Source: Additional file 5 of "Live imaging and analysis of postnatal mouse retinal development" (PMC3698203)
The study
The authors set up a CO2-independent culture chamber that keeps pieces of newborn mouse retina alive under the microscope, embedded in agarose. They film fluorescently labelled retinal cells and track individual nuclei over time.

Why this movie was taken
It is the raw, unfiltered recording of a control retina, one of the movies used for nuclear tracking. Postnatal day 0 retinas were electroporated with a plasmid for H2B-GFP, a histone fusion that labels the nuclei of transfected cells only (white on black here); untransfected cells are not visible. After 20 h of culture they were imaged by 2-photon microscopy every 30 min for a stated 24 h; the file has 45 frames, so the exact span is unsure. Single panel. The method generally uses projections of z-stacks taken at the folded edge of the explant, giving a side-on view across the tissue depth. No clock, scale bar or labels are visible in the two frames checked, and they do not mark which side of the retina is up.

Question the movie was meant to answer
What do individual labelled nuclei do over about a day in the living retina, and does this differ from one nucleus to another?

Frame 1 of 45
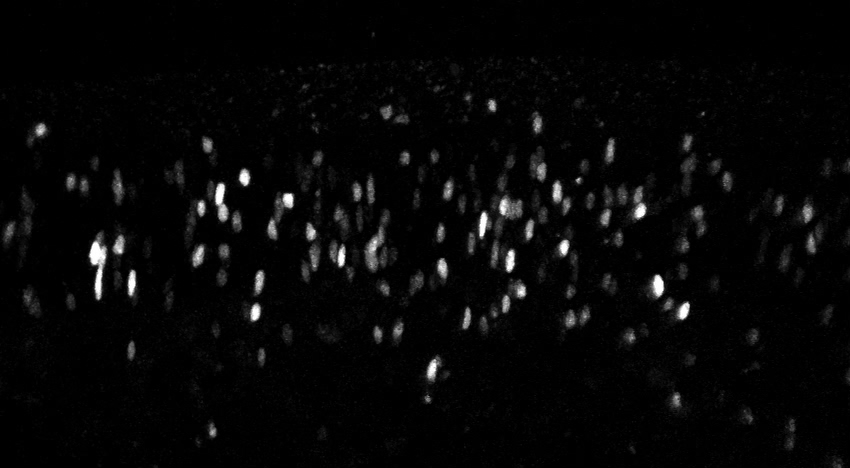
This is a newborn mouse retina, a tissue still being built. Its neuroblastic layer packs dividing progenitors together with newly born neurons. Progenitors are thin cells spanning the tissue depth, and from other work their nuclei shuttle along that axis with the cell cycle: S phase toward the basal side, mitosis at the apical (ventricular) surface. Postmitotic cells leave this cycle and move to their own layers; at this age they are mostly rods, with some amacrine and, increasingly, bipolar cells. H2B-GFP sits on chromatin, so tracking it can reveal migration, division and perhaps death, and whether nuclei behave alike.

At the start, the transfected nuclei form a broad band beneath the tissue edge, probably the neuroblastic layer. Most are ovals elongated across the tissue depth, as expected for nuclei squeezed into a crowded, radially organised epithelium. Their scatter through the band fits an unsynchronised population, though progenitors and young neurons cannot be told apart here. Few nuclei lie near the upper edge, which I suspect is apical; the sparse deeper ones may be cells headed for inner layers. Brightness differs widely, probably reflecting plasmid dose, dilution by division and imaging depth. Some nuclei touch, but one frame cannot distinguish sisters from overlapping neighbours in the projection.

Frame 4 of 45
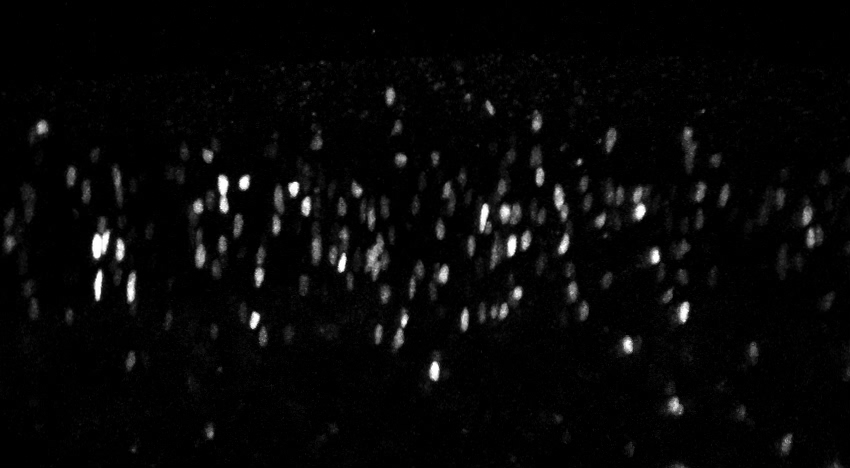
The retina's nuclei are already behaving as individuals: over about 90 min most keep roughly their places, while a few travel along the tissue depth. In the deep part of the band, one member of an adjacent pair climbs progressively toward the upper edge while its neighbour barely moves, so tissue drift cannot explain the separation. A bright nucleus nearby waits, appears to jump more than its own length in the same direction within one 30-min interval, then pauses, although it also dims, so its identity is slightly uncertain. Near the surface, another nucleus moves upward late and parts from its companion.

If that edge is apical, these could be progenitors in G2; in the zebrafish retina, actomyosin drives fast, directed apical movement before mitosis [PMC2791877]. Young rods are an equally serious alternative: in the neonatal mouse retina, postmitotic rod nuclei make dynein-driven apical bursts lasting about an hour [PMC8356022]. Several deeper nuclei shift slightly the opposite way, perhaps pushed by neighbours. I see no clear division; the bright cluster that resolves into two nuclei may simply be overlapping neighbours.

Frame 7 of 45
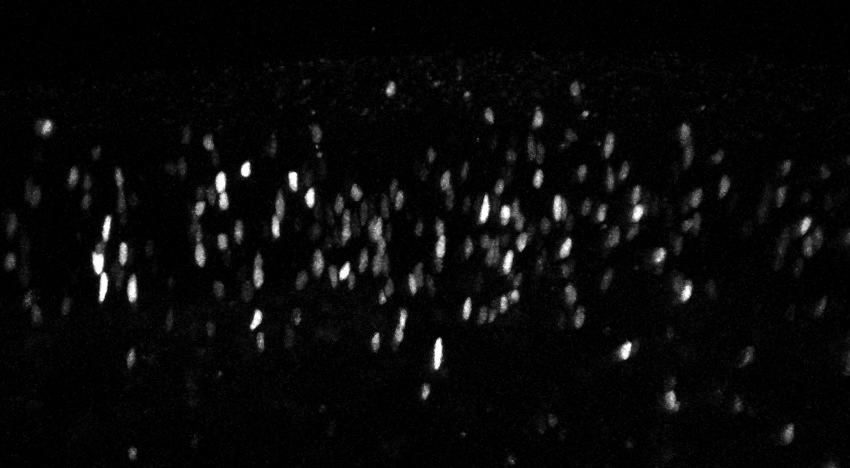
The retina's nuclei now visibly travel both ways along the tissue depth. Two near the upper edge descend: the higher one starts first and draws level with its rounder companion, then both sink into the band, covering the most ground in the last hour. If that edge is apical, these could be young daughters returning basally after mitosis, either as progenitors or new neurons. They were already separate when the interval began, so no division is seen here.

In the deeper band, a bright nucleus climbs about one nuclear length in a single 30-min step, then slows beneath a nearly stationary neighbour. Such a burst fits active transport, perhaps actomyosin-driven, though crowding could halt it. A bright side-by-side pair also splits, one member rising and the other sinking, which uniform drift cannot produce. A still deeper nucleus elongates as it rises, as if squeezing between cells. Most others barely move, so motility remains episodic and cell-specific.

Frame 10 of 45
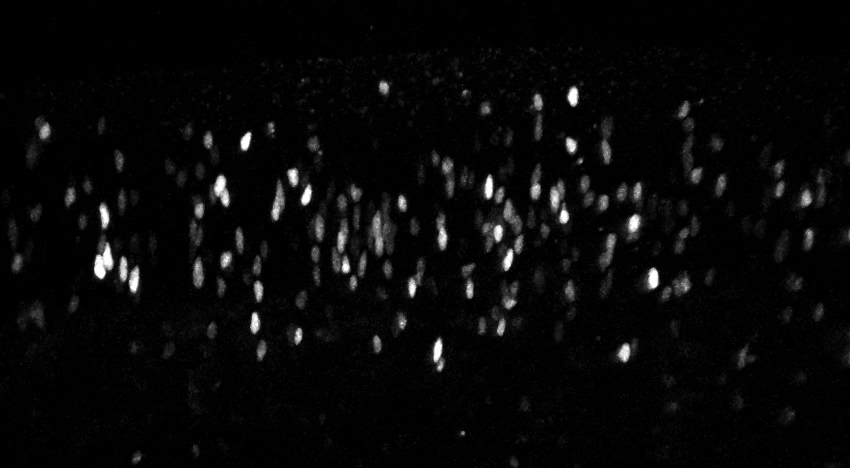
The retina's nuclei move in steps separated by rests, and close neighbours run on independent programmes. Midway through the band, two bright nuclei begin level, side by side. One drifts slightly deeper, jumps more than its own length toward the upper edge in one 30-min step and then stops, while its neighbour sinks, mostly in the last step. Another climber moves, pauses and moves again, ending just beneath a neighbour. At the right of the band, a nucleus rests for an hour, then drops about one length. Together these suggest intermittent motor activity, with crowding perhaps imposing stops; if the edge is apical, the climbers could be G2 progenitors or young rods.

Two nuclei near that edge gain three- to five-fold in total signal over these 90 min, with the biggest rise in the last step. Condensing chromatin would concentrate the signal, not multiply it, so both are probably entering the imaged depth. Left of them, a pale nucleus becomes a cluster of small bright beads in the last step with little change in total signal. That does look like condensation: either early mitosis or a fragmenting, dying nucleus. Some deep nuclei fade, perhaps by leaving the imaged volume.

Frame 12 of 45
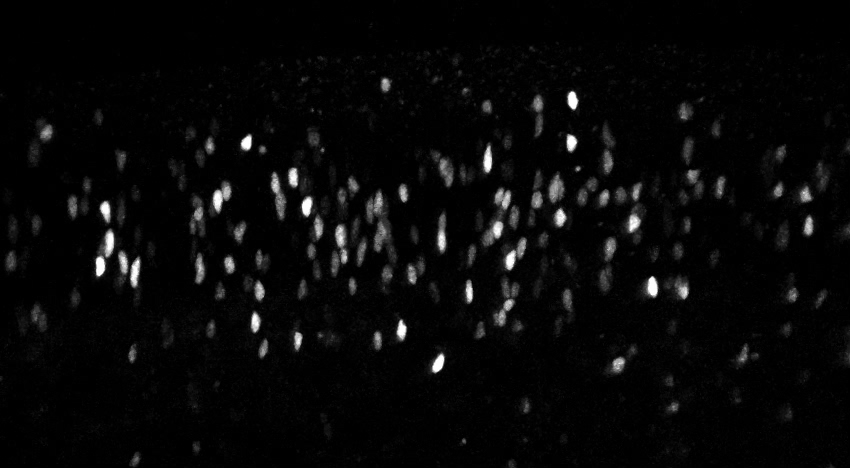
The retina's nuclei keep moving in bursts, with neighbours slipping past one another. In mid-band, a bright nucleus climbs about one length toward the upper edge in the first 30 min, then almost stops and becomes more tapered, as if wedged between cells. If that edge is apical, this could be a G2 progenitor, though a young neuron is possible. To its left in the band, a bright nucleus sinks while its partner rises, so the pair exchange order. In a touching pair further left, one climbs clear as the other stays put. Deeper down, two nuclei sink, mainly in the second step, perhaps young neurons or progenitors returning basally.

The beaded nucleus near the edge first becomes a short, lumpy bar, then is reduced to one small, round, bright body, about a third as long as a normal nucleus, which lies one nuclear length deeper. No daughter pair appears. This fits pyknosis, so the cell is probably dying, though without a death marker I cannot be sure.

The two nuclei that brightened near the edge stay bright and unsplit, and the lower one is still gaining signal, as expected if it is settling into the imaged depth.

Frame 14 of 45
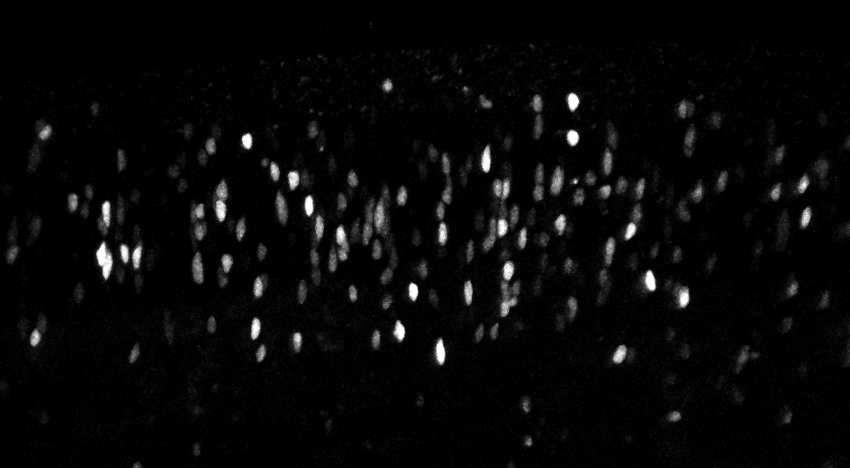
The retina's nuclei go on sorting along the tissue depth, and speed again differs from cell to cell. In mid-band, one nucleus sinks about a length over both 30-min steps, gliding rather than jumping. Another sinks as its touching partner rises, so the two part in opposite directions. The brightest deep nucleus rises in the first step, then holds, swinging from a tilt into line with the radial axis, probably as it enters a narrow space between cells. At the left, a nucleus waits one step before climbing. If the upper edge is apical, sinking fits basal return or a young neuron's migration.

Two elongated shapes resolve into stacked nuclei. One has unequal halves and neither shows a plate, so separating neighbours are likelier than sisters.

The lower of the two bright nuclei near the edge rises slightly and rounds, but remains undivided. At the far right, a dim nucleus slides up past a brighter, stationary neighbour by about one length, clearing it in the second step: a candidate G2 progenitor on its way to the edge.

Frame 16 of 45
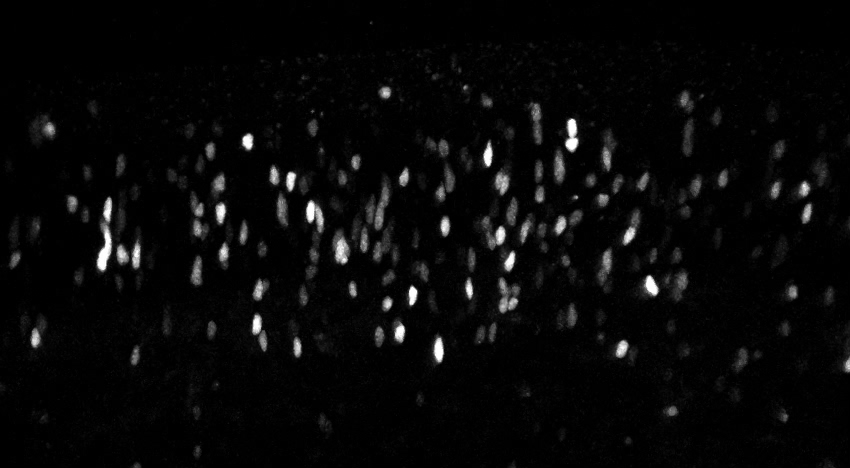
The retina's nuclei keep moving independently, and the clearest apical runs are now in two dim nuclei at opposite ends of the band. The far-left one climbs about one and a half nuclear lengths toward the upper edge, faster in the second 30 min; the far-right one climbs about a length and rounds. If that edge is apical, both fit G2 progenitors.

The two bright nuclei near the edge close on each other. The upper one sinks over both steps while the lower barely shifts, leaving them in contact but undivided. This opposite direction argues against imminent mitosis; the upper nucleus could be returning basally or be a young neuron's, and the contact does not show that they are sisters.

In the central band, three stacked nuclei climb while the bright one beneath them slows, opening a gap. The lowest climber moves mostly in the second step and draws alongside the nucleus ahead. Cells sharing a radial path may travel together, but this does not show that one pushes another.

At the left, the broad bright body stretches upward and bends late, probably one of several overlapping nuclei squeezing past neighbours.

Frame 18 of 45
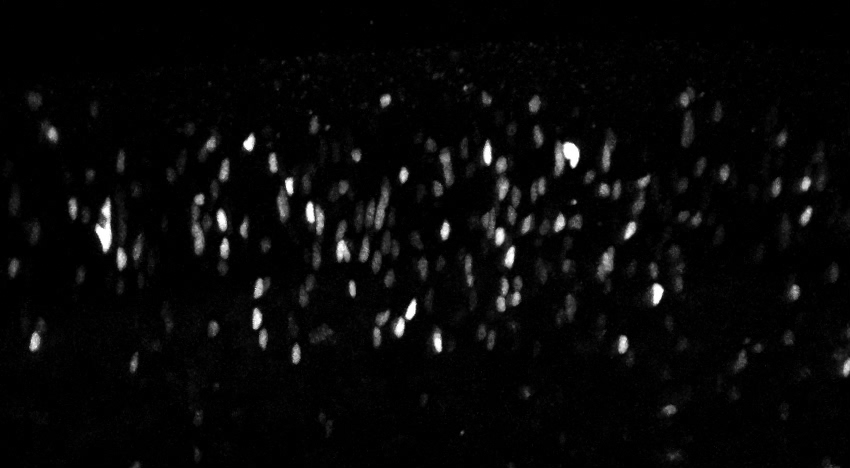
A progenitor divides at the upper edge, the first division I can trace in this movie. The dim far-right nucleus that had climbed and rounded rises nearly another length in the first 30 min and is replaced by two small chromatin bodies side by side along the surface, with a gap between them, fitting late mitosis. By the next frame they are gone and a longer, paler nucleus lies about a length deeper, probably one daughter or both overlapping. The nucleus is faint, but this makes the upper edge very likely apical. At the far left, the other climber reaches the edge and becomes round, as expected just before mitosis.

Elsewhere, the upper of the two bright nuclei near the edge keeps sinking until they merge into one outline, and a narrower tail emerges below in the second step. This is probably one nucleus squeezing past the other in projection, not division. Just below, two stacked nuclei hold for 30 min, then draw level. In the deep band, a bright nucleus sinks over both steps, faster at first. At the left, the long body shortens as its lower part climbs. The tight group of four stays together.

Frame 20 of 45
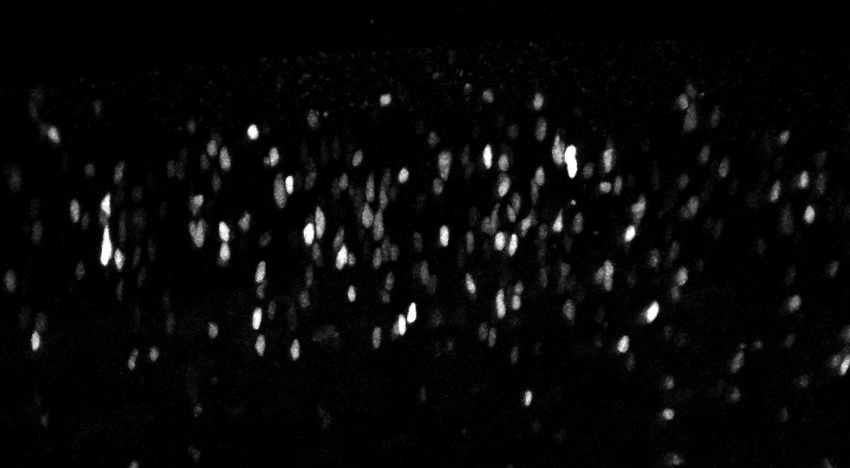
A second progenitor divides at the apical edge. At the far left, the round nucleus that had just arrived there gives way in the first 30 min to two small, obliquely placed chromatin bodies of nearly equal signal, together matching the mother's, as expected when chromosomes are shared evenly. By the next frame both have enlarged and paled, fitting chromatin decondensing in new daughters, which are still near the edge.

Deeper, nuclei continue to overtake one another. In the central band, a bright nucleus starts slightly higher than a greyer neighbour, then sinks about a length past it, fastest in the first 30 min, while the neighbour barely moves. That excludes tissue drift but not local pushing: in the neonatal mouse retina, basal movement of rod nuclei is thought to be largely passive displacement by neighbours [PMC8356022]. At the right, a deep nucleus drops in one step, then holds, tilted, above a stationary neighbour. The two overlapping nuclei near the edge emerge stacked, supporting passing over fusion. At the left, the long body resolves into two nuclei joined by a tapered tip.

A bright deep nucleus vanishes within one step, and another appears beside a deep neighbour, probably by moving out of or into the imaged volume.

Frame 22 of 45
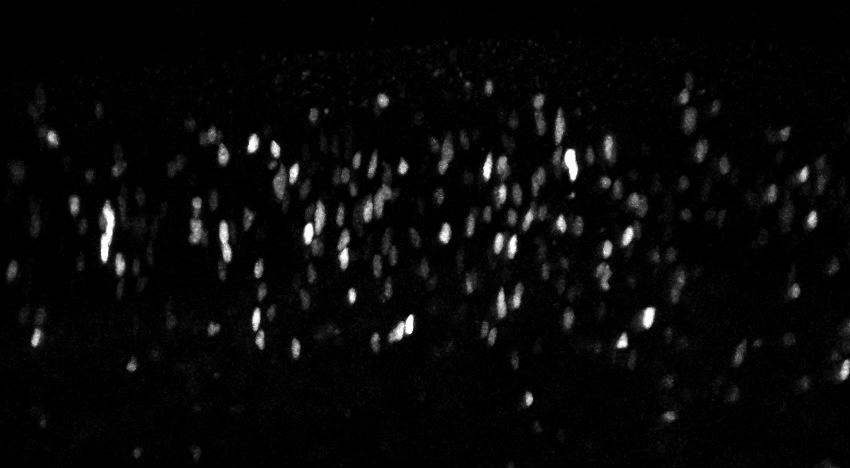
The retina's nuclei keep moving on individual schedules, and one shows strong deformation as it travels. Beside the brightest nucleus in the upper band, a greyer one narrows and lengthens while climbing most of a nuclear length, faster in the second 30 min. Its bright neighbour barely moves, which argues for active movement through a tight radial gap rather than drift. With the upper edge now probably apical, this could be a G2 progenitor, though a young rod may squeeze similarly. Deeper and to its right, another nucleus climbs steadily and clears its cluster in the second step.

The two new daughters at the far left linger at the edge for the hour, overlapping and then drawing into a stack, so neither has yet left the mitotic zone.

Left of centre, a bright nucleus near the edge holds, then sinks as two just below it rise, so opposing traffic shares the same space. In the left band, the two nuclei I called joined by a tapered tip draw back into one long outline, probably overlapping again. That reversal shows that separation alone is not evidence of division, and I see no condensed plate there.

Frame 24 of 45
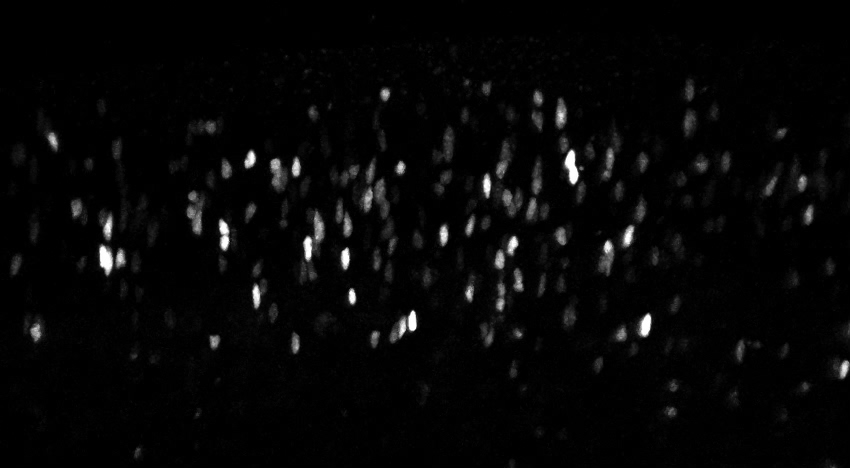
The daughters of the far-left division part company: over this hour one drops about three nuclear lengths, while its sister stays near the edge at first and sinks about one. In frame 23 their signals are equal and together close to the mother's, which supports the pairing. So sisters need not return basally together.

In the central band, a greyer nucleus touching the top of a bright one climbs clear of it, faster in the second 30 min and tapering upward, while the bright one stays put. Just to its left, another bright nucleus sinks, mainly in the same step, so traffic runs both ways at once. Local, opposed movement rules out tissue flow, but some of it may be neighbours displacing one another. The climber could be a G2 progenitor or young rod, the sinker a returning progenitor or young neuron.

The nucleus that squeezed past the brightest one rests, then climbs again and shortens, as if relaxing beyond a constriction. In the left band, the long outline opens again as its brighter lower nucleus sinks, which supports two overlapping nuclei.

An isolated bright deep nucleus drops out in the last step, but the whole field dims by about a fifth then, so lost focus is likelier than death.

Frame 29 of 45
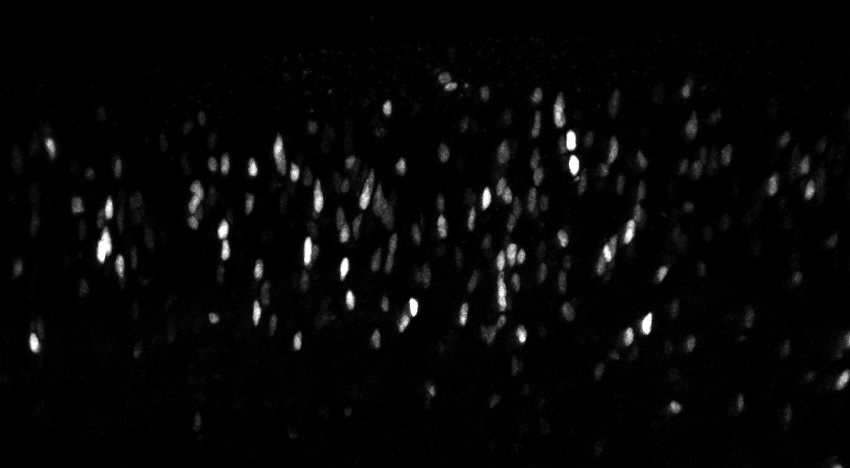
A progenitor completes its run to the apical edge and divides, the clearest mitosis so far. Its grey nucleus starts long and slim about three nuclear lengths below its division site, climbs two lengths in the first hour, then slows over the next hour while becoming shorter and wider. In the last 30 min it is replaced by two short, parallel chromatin bars, which fits anaphase or telophase. Each bar carries about half of the mother's signal, so the chromosomes have been shared evenly.

The sequence matches interkinetic migration: in the zebrafish retina, actomyosin carries a G2 nucleus rapidly to the mitotic zone [PMC2791877]; the motor in this tissue is untested. There the cell rounds and its spindle segregates the chromosomes. It confirms the upper edge as the mitotic zone, though not every climber need be a progenitor. The bars sit obliquely stacked, but a projection cannot settle the division angle or daughter fates.

Elsewhere, the brightest upper pair separates without dividing, and a bright deep nucleus sinks slowly by about one length, so only some nuclei make this apical run now.

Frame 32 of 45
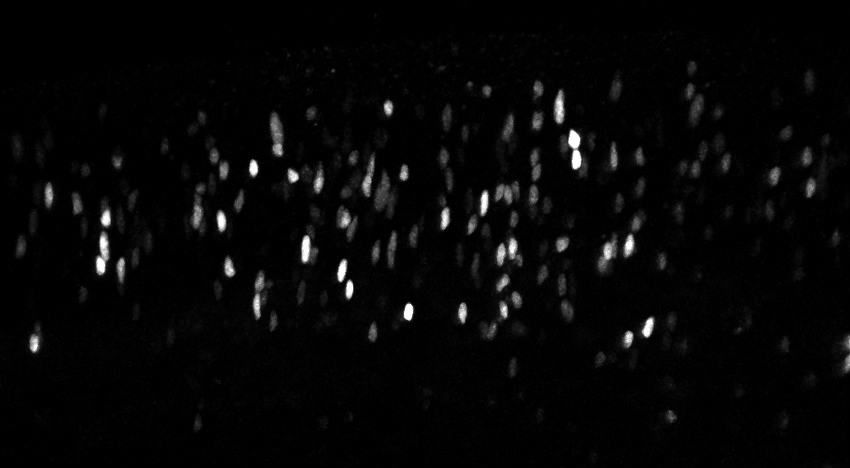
Both daughters of the last division are now probably returning basally, one well ahead of the other. Within 30 min the chromatin bars are gone: one oval nucleus lies just below their former site, and a matching one has appeared about two and a half nuclear lengths deeper. Each carries nearly half of the mother's signal, which makes them likely sisters. The upper one then lengthens and sinks over the next hour, while the leader merges with deeper neighbours and is lost. In the zebrafish retina most daughters also leave the surface within minutes of birth [PMC7538155]. Neither fate is known.

Descent is not only post-mitotic: at the far left, a nucleus sinks about two lengths, faster after the first 30 min, while nearby nuclei hold, so drift cannot explain it, although pushing by unlabelled neighbours could. Left of centre, a compact bright nucleus slides down past a longer grey one and they exchange order, mostly in the last step. In a stacked pair below, the lower member drops about one length, then stops.

At upper right, a nucleus climbs away from its neighbour toward the edge, possibly in G2, but shows no mitosis. Several of the deepest nuclei fade, which may only mean they left the imaged volume.

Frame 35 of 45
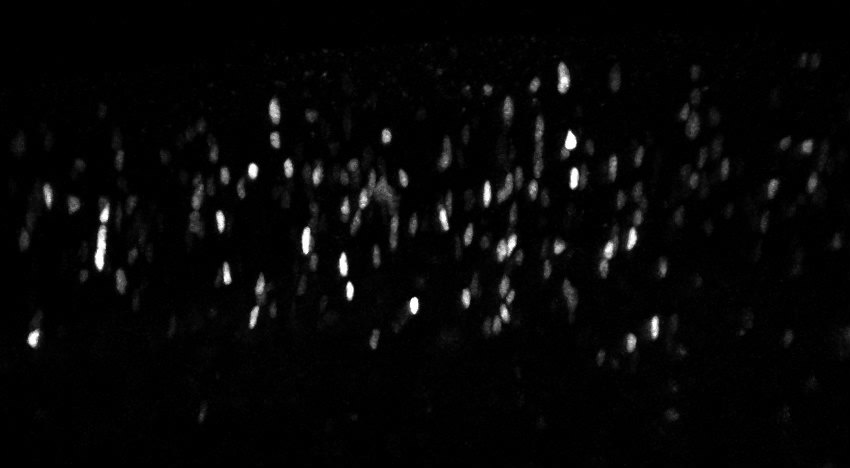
Another progenitor divides at the apical edge. At the far right, a dim nucleus just below the edge barely moves for an hour; in the last 30 min it is gone, and two compact chromatin masses lie side by side about a nuclear length higher. They carry equal signal, together matching the mother's, so this fits a final rise followed by anaphase or telophase. The daughters separate roughly parallel to the surface, though the projection hides part of the angle.

Other nuclei show both phases of traffic. Right of centre, a bright tapered nucleus climbs about one length, fastest at first, and ends blunter but undivided: a candidate G2 progenitor. Nearer the middle, a compact nucleus descends over one length, then slows, fitting basal return or a young neuron's migration.

Below the climber, the brightest pair separates as its lower member sinks steadily. At the left, a long outline resolves into two nuclei as the upper one rises, probably neighbours that had overlapped.

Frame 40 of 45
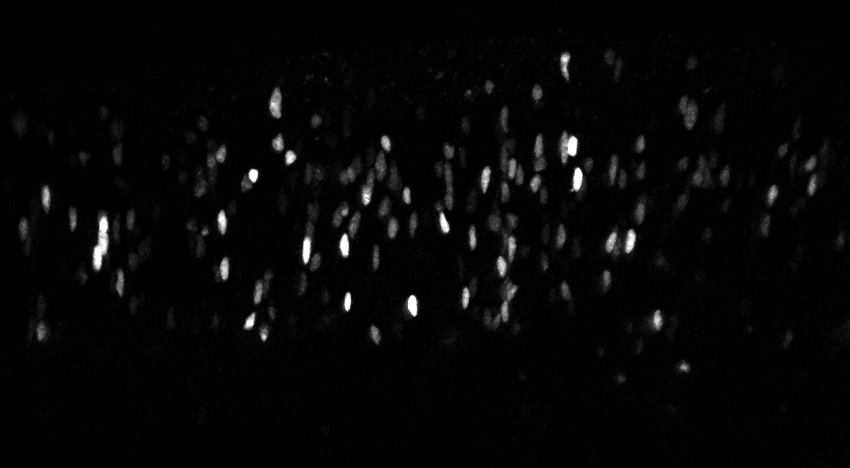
Three progenitors divide at or near the apical edge within about 90 min. The bright nucleus near the edge rises and rounds over the first hour, then turns into a bent, elongated chromatin mass, fitting a late mitotic figure. By the next frame one nucleus remains near the edge and a slimmer one lies about three and a half nuclear lengths below, beside a bright neighbour. Each carries about half of the mother's signal, so these are very probably sisters, one returning basally far ahead of the other.

To the right, a dim progenitor's chromatin rounds, broadens into two lobes along the surface, then resolves into two equal nuclei. Left of the bright one, a nucleus shortens into a ball about two lengths deeper than the other divisions and is replaced, slightly higher, by a close pair; afterwards an elongated nucleus lies below, probably a daughter squeezing basally. A fourth, very faint nucleus in the left half reaches the edge, rounds and flattens into a bar, perhaps also mitotic. At the far right, the previous pair sinks and spreads apart along the depth.

Most nuclei deeper in the band barely move. The clustered divisions may be chance, and daughter fates remain unknown.

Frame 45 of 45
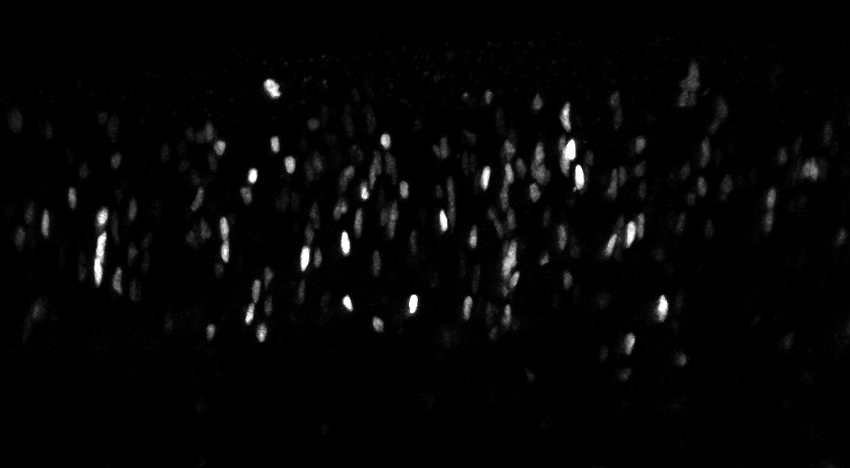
The retina ends the movie with both halves of the apical cycle in view: one daughter leaves the mitotic zone as another nucleus probably enters division. The bright daughter left near the edge drops more than one length in the first 30 min, stretching into a taper, then creeps basally over the next two hours. Its slimmer sister, which had dropped first, stays beside its bright neighbour. To their right, the dimmer daughter pair also leaves the edge, one ahead of the other, and the two end stacked.

To the left, a bright nucleus edges upward, then in the last step turns compact, lobed and tilted with no loss of total signal, fitting chromatin condensed in mitosis, though no separated daughters are visible. The very faint bar near the edge gives way to two small, equally faint bodies, probably another division. At the right, a dim cluster climbs steadily, perhaps progenitors in G2.

At the far left, the long body resolves into three stacked nuclei as its lower part sinks. Most others hold position. Over about a day, then, nuclei rest, shuttle and sometimes divide on individual schedules; which become neurons cannot be told from H2B-GFP alone.

